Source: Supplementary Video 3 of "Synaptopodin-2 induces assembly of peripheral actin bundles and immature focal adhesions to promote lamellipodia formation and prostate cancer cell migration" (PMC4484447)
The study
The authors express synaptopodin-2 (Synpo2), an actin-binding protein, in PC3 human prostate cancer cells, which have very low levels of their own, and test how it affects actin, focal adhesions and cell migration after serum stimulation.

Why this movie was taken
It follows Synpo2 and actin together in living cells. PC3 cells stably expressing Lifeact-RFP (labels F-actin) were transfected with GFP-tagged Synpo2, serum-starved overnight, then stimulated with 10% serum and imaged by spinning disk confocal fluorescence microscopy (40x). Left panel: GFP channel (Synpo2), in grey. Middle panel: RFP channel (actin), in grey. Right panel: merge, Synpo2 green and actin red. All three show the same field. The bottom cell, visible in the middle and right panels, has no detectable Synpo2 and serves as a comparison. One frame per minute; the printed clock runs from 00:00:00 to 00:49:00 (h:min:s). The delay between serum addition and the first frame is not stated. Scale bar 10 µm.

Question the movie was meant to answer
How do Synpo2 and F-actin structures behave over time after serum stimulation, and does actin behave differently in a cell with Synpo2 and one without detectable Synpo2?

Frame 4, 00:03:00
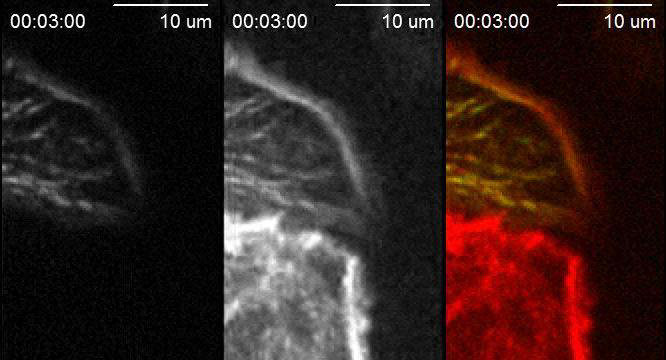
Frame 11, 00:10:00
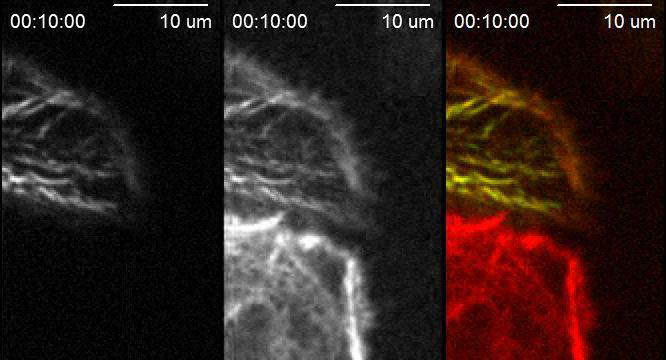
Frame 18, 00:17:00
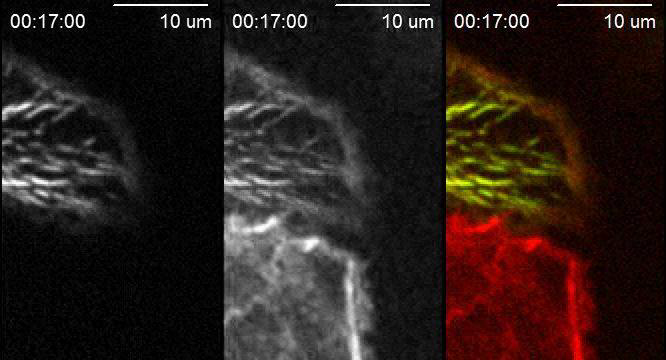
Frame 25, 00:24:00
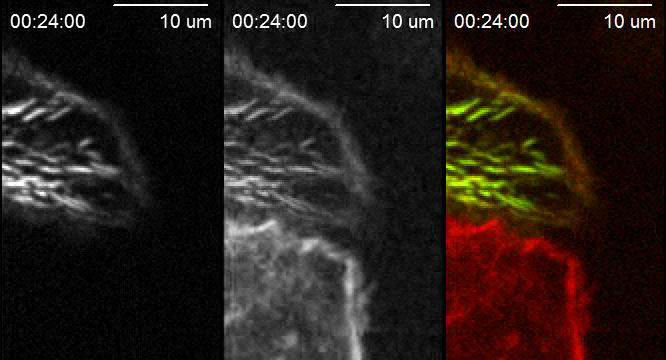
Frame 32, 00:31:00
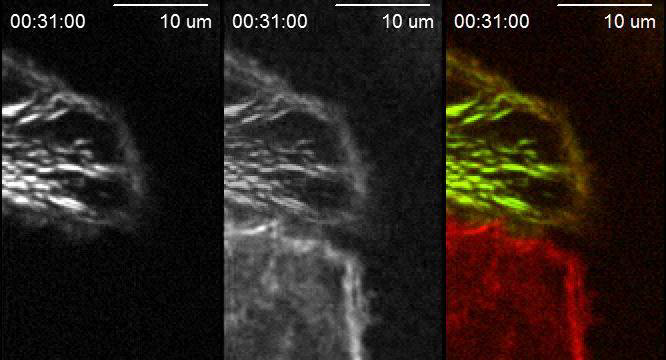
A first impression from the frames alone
Synpo2:Lifeact ratio rises from the margin inward, as if actin acquires Synpo2 while it flows. Seen: within single frames the outer arc is Lifeact-rich and Synpo2-poor, the outer ends of the middle and lowest bundles are intermediate, and the interior bars are Synpo2-rich. At about 12-24 min Lifeact strands fan toward the lower corner beyond where Synpo2 is strong. Bleaching cannot easily make a spatial gradient inside one frame. Inference: because the actin travels inward, distance partly reads as filament age, so Synpo2 may join late, after filaments are aligned or tensed, rather than at assembly. Alternatives are Synpo2 competing with Lifeact for filament sites, or a height difference between arc and bars.

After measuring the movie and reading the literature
Synpo2 marks inner actin bundles, not edge actin
In the one cell filmed, the actin rim at the edge carries about half as much Synpo2 per unit of actin label as the inner bundles, with most of the change in a narrow zone behind the rim; whether Synpo2 joins existing filaments there is untested.

No test here can show Synpo2 joining existing filaments: the paper has no FRAP, z-stack, second live actin label or live blebbistatin experiment, and everything below comes from one cell in one movie.

The first reader's observation holds. The Synpo2:Lifeact ratio is higher in inner bars than at the margin in 11 of 11 measured frames between 8 and 33, about two-fold (frame 18: 0.53 to 1.12). It survives matching for Lifeact brightness at mid intensity in 10 of 10 frames, though the few brightest rim pixels nearly equal the bars in two frames. The Synpo2-negative neighbour is red and not green, which argues against bleed-through.

The idea that actin keeps acquiring Synpo2 while it flows is only partly supported. Along the middle bundles the structure-only ratio rises 1.4-2.2 fold between x=130 and x=100 in 8 of 8 time blocks, then agrees within 10% between x=90 and x=40 in 6 of 8. That is nearer a step than a ramp. Its position is steady from frame 8 to 36 in the middle band, roughly steady in a second, and not in the other two.

Tracking is mixed. Following inward motion from near this zone, the ratio normalised to interior bars rises in 31 of 36 overlapping streamlines, but Synpo2 signal itself rises in only 17 of 36, and about doubles at constant Lifeact in 3, all in the middle bundle. Independent patch tracks from the outer zone gain more than 10% in 30 of 53; nearest the rim, stationary segments gain as often as moving ones (3 of 5 against 10 of 22), and rim actin and Synpo2 both fade. Much of the rise can therefore be rim actin disappearing from around Synpo2-rich bundles. Among deeper tracks only 6 of 41 gained, although some of these changed depth through the mask, not by moving.

The paper already displays the pattern: Figures 2 and 4 show phalloidin-rich, Synpo2-poor lamellipodia around Synpo2-rich bundles, which makes a pure Lifeact effect unlikely. Against a Synpo2-free edge, Figure 3A marks Synpo2 in the lamellipodial edge, and blebbistatin leaves it intense near the periphery.

Formation of arcs at the lamellipodium-lamella interface and sorting of actin-binding proteins between networks are known. What remains new is a measured, mainly step-like Synpo2:actin profile in one cell. I favour two actin populations meeting in a narrow transition; late loading on the same filaments is possible, at about 20%. FRAP of Synpo2 on both sides of the step, with z-stacks, would decide.

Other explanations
1. Mixing: Synpo2-rich bundle tips overlap Synpo2-poor rim actin that disassembles. For: GFP falls or is flat in 19 of 36 streamlines; stationary margin segments also rise; in one strand the ratio boundary travels with the bundle. Against: 3 middle-bundle streamlines with GFP about doubling at constant RFP. About 55% as the main cause of the tracked rise; not excluded. 
2. Synpo2 present from assembly of new bundles (the authors' view): fits the same step; about 20%, not separable. 
3. Steady acquisition with filament age: against it, the profile is flat within 10% from x=90 to 40 in 6 of 8 blocks and only 6 of 41 deeper tracks classed as moving in gained more than 10%. Limits: that class is by depth, which includes mask changes, and flow by kymograph was reported only for x about 80-110. About 10%. 
4. Lifeact bias or Lifeact-Synpo2 competition as sole cause: about 7%, because fixed cells with phalloidin and myc-Synpo2 look alike. 
5. Height or focus as sole cause: about 10%; no z-stack. 
6. Bleaching: cannot make a within-frame gradient, but inflates raw ratios over time.

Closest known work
Nearest: PMC4484447 (source, opened): the spatial pattern in fixed cells and the inward flow. New here is only the measured ratio and its mainly step-like profile in one cell. 
PMC4714978 (opened in part): arcs arise at the lamellipodium-lamella interface and fuse in centripetal flow; same conversion, no Synpo2. 
PMC3978067 (opened in part): GFP-alpha-actinin dims toward a sharp lamellipodium-lamellum boundary where flow slows; a sharp boundary too, but opposite intensity trend and, compared with the middle bundle here, opposite speed change. 
PMC7688639 (opened in part): actin-binding domains prefer front or rear networks, and Lifeact itself is uneven; general mechanism for sorting. 
PMC10778272 (opened in part): SYNPO2a C-terminus with alpha-actinin in stress-fibre dense bodies; no dynamics.

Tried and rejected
First distance profile for frames 8 and 11 was wrong (cells merged in the mask); redone. Raw track ratios rise everywhere because GFP rises and RFP bleaches; normalised to same-frame bars. Patch tracks can hop in dim rim areas; kymograph streamlines were the second test. My earlier statement that middle-bundle GFP doubles at constant RFP from frames 17 to 29 was too broad: on that line it fits 1 of 8 streamlines, plus 2 of 6 on an overlapping line. The parallel line through (50,118) shows no GFP gain in 4 of 4, and the top line none in 7 of 7. Structure-only ratio 20-40 px deep is uneven in time (0.43 at f11, 1.63 at f25, 1.03 at f29). Video 2 profile saturates in the bars and lacks actin.

